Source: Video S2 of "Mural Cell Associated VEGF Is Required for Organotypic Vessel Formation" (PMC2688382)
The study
The authors grow primary human endothelial cells together with primary human mural cells (the cells that surround blood vessels) in microtiter plates, and use imaging, drugs and gene manipulation to study how mural cells affect endothelial cell behaviour.

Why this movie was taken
It is the late time point of the basic description of the untreated co-culture, filmed from 216 to 240 h after seeding. Human umbilical vein endothelial cells (HUVEC) express GFP (green), which marks the cells and is not an activity sensor. Pulmonary artery smooth muscle cells (PA-vSMC) are also present but carry no label, so they are not seen. Single panel, 96-well plate, Zeiss LSM 510 Meta confocal microscope, 37°C, 5% CO2, one image every 15 min. No clock or scale bar is visible in the two frames checked, and the scale is not stated. The file has more frames than this interval would give, so the exact time per frame is unsure.

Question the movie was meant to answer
What do the endothelial cells do, in shape, position and contacts with each other, over one day at this late stage of co-culture?

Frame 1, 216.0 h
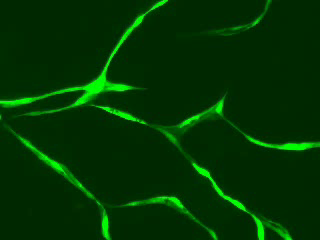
Nine days after seeding, the HUVEC are joined into a sparse, branching network of cords, instead of the flat, cobblestone sheet they usually form when grown alone. In the study's movie of earlier days, scattered cells spread, lengthen and link into such cords by about 51 h, so this network is probably already old. Each GFP-filled cell is drawn out along its cord, with a thicker body, probably around the nucleus, tapering into thin processes that meet or overlap the next cell. Differences in GFP level between neighbours help show that a cord is a chain of several cells.

The spaces between cords look empty but are presumably occupied by unlabelled PA-vSMC. From other work, mural cells supply growth factors and matrix, and through contact can restrain endothelial division and stabilise vessels, while VE-cadherin junctions hold endothelial cells together. None of these is reported here, because GFP marks only cell shape and position; nor can this view show whether the cords have lumens.

The network looks established but not fully closed. Several cords converge on a thick multicellular junction, and a thinner, sheet-like stretch spans another branch point. Pointed processes end freely beside both, and some neighbours are linked only by fine strands. These could be exploring tips or retracting remnants. The next day should show whether cells still migrate along cords and exchange contacts, or hold the pattern.

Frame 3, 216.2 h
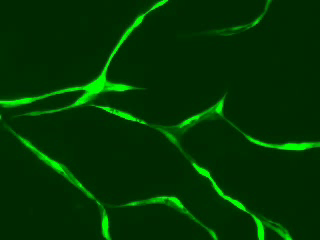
The endothelial network did not visibly change over this interval: the HUVEC keep the same shapes, their thick bodies stay at the same points along the cords, and every junction and fine link between neighbours persists. The free pointed processes beside the thick junction and the sheet-like branch point neither extend nor withdraw, so whether they are exploring tips or retracting remnants stays open.

This stillness says nothing about how stable the cords are, because these frames repeat one exposure of the culture. No biological time has been sampled yet, so neither movement nor its absence can be inferred.

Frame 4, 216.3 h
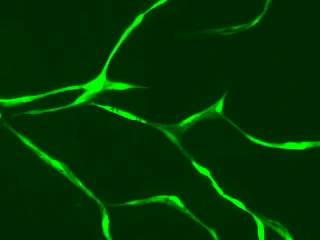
The endothelial network holds its pattern, with only slight changes within it: every HUVEC cord, branch point and fine link persists, and no cell body clearly moves along its cord. Most of the small displacement is shared by neighbouring cords, so it is better read as drift of the culture or stage than as migration.

Two local differences hint at live remodelling. In the long cord below the thick junction, the overlapping GFP-filled strands are distributed slightly differently around the cell body, as if neighbouring cells were sliding or reshaping against each other within an intact cord. The free process pointing away from the junction also reaches marginally farther, which would favour an exploring tip over a retracting remnant, but the gain is too small to count as growth yet. If real, such extension would probably be driven by actin at the tip, which GFP does not report.

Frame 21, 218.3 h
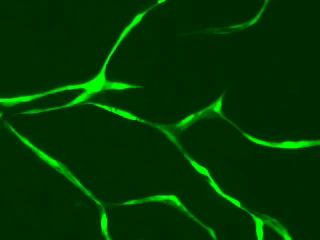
The HUVEC keep their network intact while individual cells shift slowly within it, most clearly along the beaded cord below the sheet-like branch point. There the chained cell bodies creep toward that branch point, more than the slight general drift. The leading cell's process fills with more GFP-bearing cytoplasm, while the strand behind the trailing cell lengthens and thins without breaking. Between the two, a small spur emerges beside the upper cell's tail, showing that one cell's end overlaps the other's rather than simply abutting it. This gradual movement suggests actomyosin-driven migration along a shared track while adhesion holds, though pulling by unseen PA-vSMC could contribute.

The cord rising from the thick junction also thins between two bodies near its far end, probably as cytoplasm redistributes. The free process beside that junction ends slightly shorter, so the earlier hint of exploratory extension does not hold up. No cell divides, detaches or makes a clear new contact.

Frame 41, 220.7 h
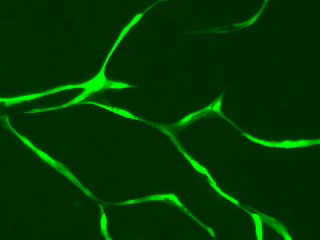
The HUVEC keep the network's layout while several cells draw in their ends. The free process beside the thick junction shortens again, and the one below it withdraws toward the junction against the shared drift, so these two tips now look more like retracting extensions than advancing sprouts. Actomyosin contraction with loss of tip adhesion probably drives this, though GFP reports neither.

Contacts are also being thinned. In the long lower cord, GFP-filled cytoplasm pulls back from the three-way branch point, leaving only a faint link to the neighbouring cells, while its opposite end becomes blunter. Along the cord rising from the thick junction, the far cell leaves the field and a fine strand remains behind it. Both fit cells sliding along a shared path, perhaps still tethered, but membrane too thin to see could hide or mimic separation.

The beaded cord's upper cell keeps creeping toward the sheet-like branch point until about 220 h, its leading process filling with cytoplasm as its body lengthens, and then pauses. The lower cell shifts much less, while its strand to the forked cells keeps thinning, so the front advances ahead of any clear release at the rear.

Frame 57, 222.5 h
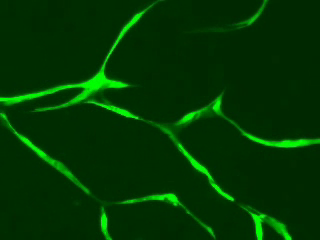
The HUVEC resume migrating along their tracks, and one link between them now gives way, at least in GFP. In the beaded cord, the upper cell pushes a small bright tip toward the sheet-like branch point from about 221.6 h and its process fills in behind, while the trailing cell's rear withdraws. A dark gap opens between that rear and the forked cells by about 222.2 h. Actomyosin-driven advance with release of rear adhesion would explain this pairing, though a membrane tether too thin to see may persist. The slowing noted earlier was therefore only a pause.

Elsewhere, the process below the thick junction shortens further, mostly after 221.9 h, supporting retraction, while its neighbour holds. The long lower cord's cell shifts away from its three-way branch point, leaving a fainter link. Near the bend of the neighbouring cord, small beads appear along a thinning process, probably a retracting tail. Conversely, the strand leading to the triangular node thickens, so contacts are reinforced in places as well as lost.

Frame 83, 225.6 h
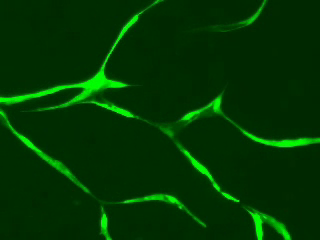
The HUVEC turn out to be shuttling rather than migrating one way. In the beaded cord, the upper cell's bright front begins drawing back from the sheet-like branch point at about 223.5 h, leaving a faint strand, and from about 224.7 h the lower cell's end also pushes back toward the forked cells. The gap to those cells persists. Bipolar cells confined to one track could do this by switching which end grips, or unseen PA-vSMC could be pulling them. In aortic-explant sprouts, endothelial cells also make frequent U-turns along a branch (PMC6594931).

The process below the thick junction lengthens again, fastest after 224.5 h, so my reading of it as simply retracting was too firm. It probes and withdraws.

Near the bend, the long tail pulls in from its far end, faster late on, as a retracting process would. The bright body at its base meanwhile becomes mottled, and a bead appears beside it at 224.4 h. Blebbing or local contraction could do this, and GFP cannot tell stress from ordinary reshaping. On the rising cord, the near cell's outer end blunts and draws in by 224.7 h, but the thin strand to the far cell stays visible throughout, so their link holds in GFP.

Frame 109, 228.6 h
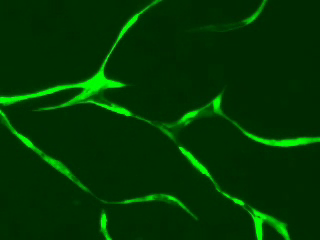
The body at the bend abruptly loses about a third of its GFP between 225.6 and 226.3 h, while its neighbours do not brighten enough to have received it. The mottling and bead vanish with it, leaving a smooth, dimmer cell whose tail keeps retracting. Death and membrane leakage of one of two overlapping cells would explain this, though fast flattening of a single cell is possible and no death marker is present.

Elsewhere the HUVEC rebuild one contact while losing another. In the beaded cord, the lower cell extends a small bright tip toward the forked cells, which reach back with fine strands. The gap is nearly bridged by 227.1 h and closed in GFP by about 227.5 h, then the overlap thickens. The separation I described at 222.5 h was therefore reversible, although touching in GFP does not prove a VE-cadherin junction. Meanwhile the upper cell's rear bulge drains into a thin strand and its front becomes blunt and bright, so cytoplasm is probably shifting forward with the two cells still linked.

At the three-way branch point, the short lower cell's tip withdraws and a dark gap opens by about 227.1 h, while the other two cells stay joined by a fine strand. The process below the thick junction shortens again, consistent with repeated probing and withdrawal.

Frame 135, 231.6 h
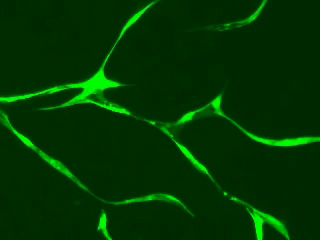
The lower cell of the beaded cord now loses its GFP abruptly, as the body at the bend did. Its strand to the upper cell thins and fragments into beads by about 229.6 h. Its body stays bright until about 230.4 h, then the signal there halves within one image interval, leaving isolated beads and a dim strand to the forked cells. The forked cells do not brighten to match, so withdrawal of its cytoplasm among them is unlikely, although their GFP is nearly saturated. Death with membrane leakage fits better, but no death marker is present. The contact rebuilt at 228.6 h may therefore have been brief as a link between two living cells.

The upper cell meanwhile extends its blunt front into a taper that meets the sheet-like branch point by about 230.6 h, perhaps re-anchoring there as its rear link fails. Beads also mark the thin link from the thick junction to that branch point, probably membrane remodelling or retraction. The gap at the three-way branch point persists, and the short lower cell begins a side bulge.

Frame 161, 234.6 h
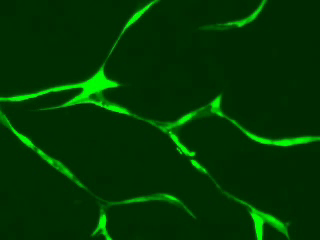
The upper cell of the beaded cord rapidly breaks apart. Its front taper has already withdrawn from the sheet-like branch point by 232.1 h, so the re-anchoring I suggested did not hold, and the body stays compact and bright until 233.6 h. By 233.9 h lobes and beads erupt along it, within one image interval, and by 234.6 h two bright, ragged pieces are separated by a gap, the upper one now reaching the branch point. Contraction, blebbing and fragmentation best fit apoptosis. Division is a serious alternative, since dividing cells also compact, bleb and part, but no clear rounding is seen. Daughters should smooth out and spread; dying fragments should fade.

Elsewhere the HUVEC restore links. Beads in the strand to the forked cells fade after 233.1 h, leaving it smooth and continuous, and the beaded link from the thick junction also fills, so beading did not mean breakage. The short lower cell sends out a side process and rejoins the three-way branch point from about 233.1 h, at least in GFP. In contrast, the rising cord's strand thins strongly beside the thick junction, so cytoplasm is leaving that contact.

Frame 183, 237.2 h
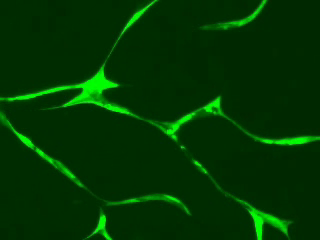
Apoptosis is now much the better reading for the upper cell of the beaded cord, because its pieces shrink and fade instead of smoothing and spreading as daughters should. The upper piece collapses first, mostly between 234.6 and 235.9 h, and the lower one then thins into separate fragments. By 237.2 h one bead and a short lower fragment remain, joined by a very faint strand. A compact, bright, rounded body appears at the sheet-like branch point by 235.1 h and stays there. From about 235.5 h bright lumps also appear in the sheet beside the triangular node, with a dark pocket between them by 237.2 h, and the sheet gains about a quarter more GFP. Neighbouring HUVEC may be engulfing fragments, as endothelial cells can elsewhere (PMC5712531), but uptake is not shown, and the sheet's cells could instead be contracting or becoming stressed themselves. The strand to the forked cells survives, so it is probably their process, though a remnant is possible.

Surviving HUVEC keep adjusting: the strand from the triangular node thins as cytoplasm shifts along its cord. The short lower cell's restored link to the three-way branch point stays thin but unbroken in GFP while its side process lengthens, and the bend cell's tail shortens and blunts.

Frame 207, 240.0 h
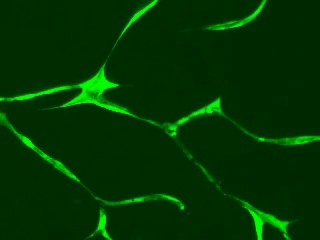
The HUVEC network closes the day with the beaded cord reduced to a dim, uneven strand. Remnants of the upper cell keep fading, fitting apoptosis. The faint strand between them and the sheet-like branch point was already present at 237.2 h and does not brighten, while one bead slides along it away from the branch point and breaks up by about 239.4 h. Debris spreading along an old track explains this partial refilling at least as well as new growth. The strand toward the forked cells thins, beads and nearly breaks by 239.5–240 h, so my view that it was their stable process now looks less secure.

Trouble now spreads to other cells. In the cord beyond the triangular node, the cell's near end beads from about 238 h, and its body loses about a fifth of its GFP within one image interval by 239.4 h and becomes mottled. Leakage or stress would fit, as earlier, though the cell remains in place. At the sheet-like branch point, GFP forms a ring around a dark space late on: a vacuole, an engulfed fragment, or cells folding around a gap.

The bend cell migrates: its front advances along the long lower cord as its tail shortens, curls and leaves a speck behind. The short lower cell's link to the three-way branch point fills again. Most cords therefore outlast their members; no division was clear.

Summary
The HUVEC behave as elongated, tapering cells linked into a sparse network whose layout outlasts many changes in its members. Actomyosin-driven migration, adhesion and guidance by matrix or unlabelled PA-vSMC probably produce this, but GFP reports none of them. From 216 to 222 h, cells creep along their cords, and the beaded cord parts from the forked cells at about 222.2 h. Its cells then slide back, and the gap closes at about 227.5 h, so contacts can be lost and remade, at least in GFP. Cells are also lost. The body at the bend drops about a third of its GFP between 225.6 and 226.3 h, the lower cell of the beaded cord loses half the signal at its site between 230.4 and 230.6 h, and the upper cell breaks up from 233.9 h and fades, most likely by apoptosis. By 240 h only dim, uneven strands cross that track, and the cell beyond the triangular node has dimmed and mottled. Elsewhere, the surviving bend cell pulls in its tail while its front advances, the short lower cell leaves the three-way branch point at about 227 h and rejoins it at about 233 h, and the main branch points hold.

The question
The movie answers it partly. The HUVEC stay elongated and joined in cords (216.0 and 240.0 h), never forming a cobblestone sheet. Most shift only modestly, along existing tracks; the beaded cord (218.3 to 225.6 h) and the bend cell (225.6 to 240.0 h) move most. Contacts thin, break and sometimes re-form (222.2, 227.5, 233.1 h), and the beaded cord loses most of its GFP by 240.0 h. No division or clear new branch is seen. One field cannot show how typical this is. The file holds only about 66 different images, which at one per 15 min would span about 16 h rather than 24 h, so the hours are nominal and speeds uncertain. Unlabelled PA-vSMC and missing junction and lumen markers leave mechanism and true cell–cell adhesion open.

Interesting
1. Three bodies in one field lose GFP abruptly or break up, and a fourth dims late (226, 230.5, 234, 239.4 h). Each shows beads or mottling before or at the loss. This could be pruning through lost adhesion or survival signals, or phototoxicity, which a cluster in one filmed field makes a serious rival. Apoptosis is likely for the upper cell of the beaded cord, less certain for the others. Test with a live caspase-3/7 reporter plus a membrane-leak dye, varying light dose and PA-vSMC density, and score fields never filmed.

2. A faint strand persists along the vacated track while debris moves along it (237.2 to 240.0 h). It may be remnant membrane or a survivor's process. In other systems reuse of old matrix sleeves is debated: tumours can reuse them after short treatment, while corneal vessels mostly did not after long regression (PMC6863948). Confidence in regrowth is low. Test with mosaic two-colour HUVEC, collagen IV staining and labelled PA-vSMC, filmed longer.

3. A compact bright body appears at the sheet-like branch point by 235.1 h, bright lumps follow beside the triangular node, and a ring around a dark space is visible at the branch point late on (240.0 h). The HUVEC may have engulfed fragments, or formed vacuoles or an early lumen; folding or stress is equally possible. Confidence is low. Test with confocal z-stacks, a pH-sensitive label for engulfed cells, and podocalyxin and VE-cadherin staining.

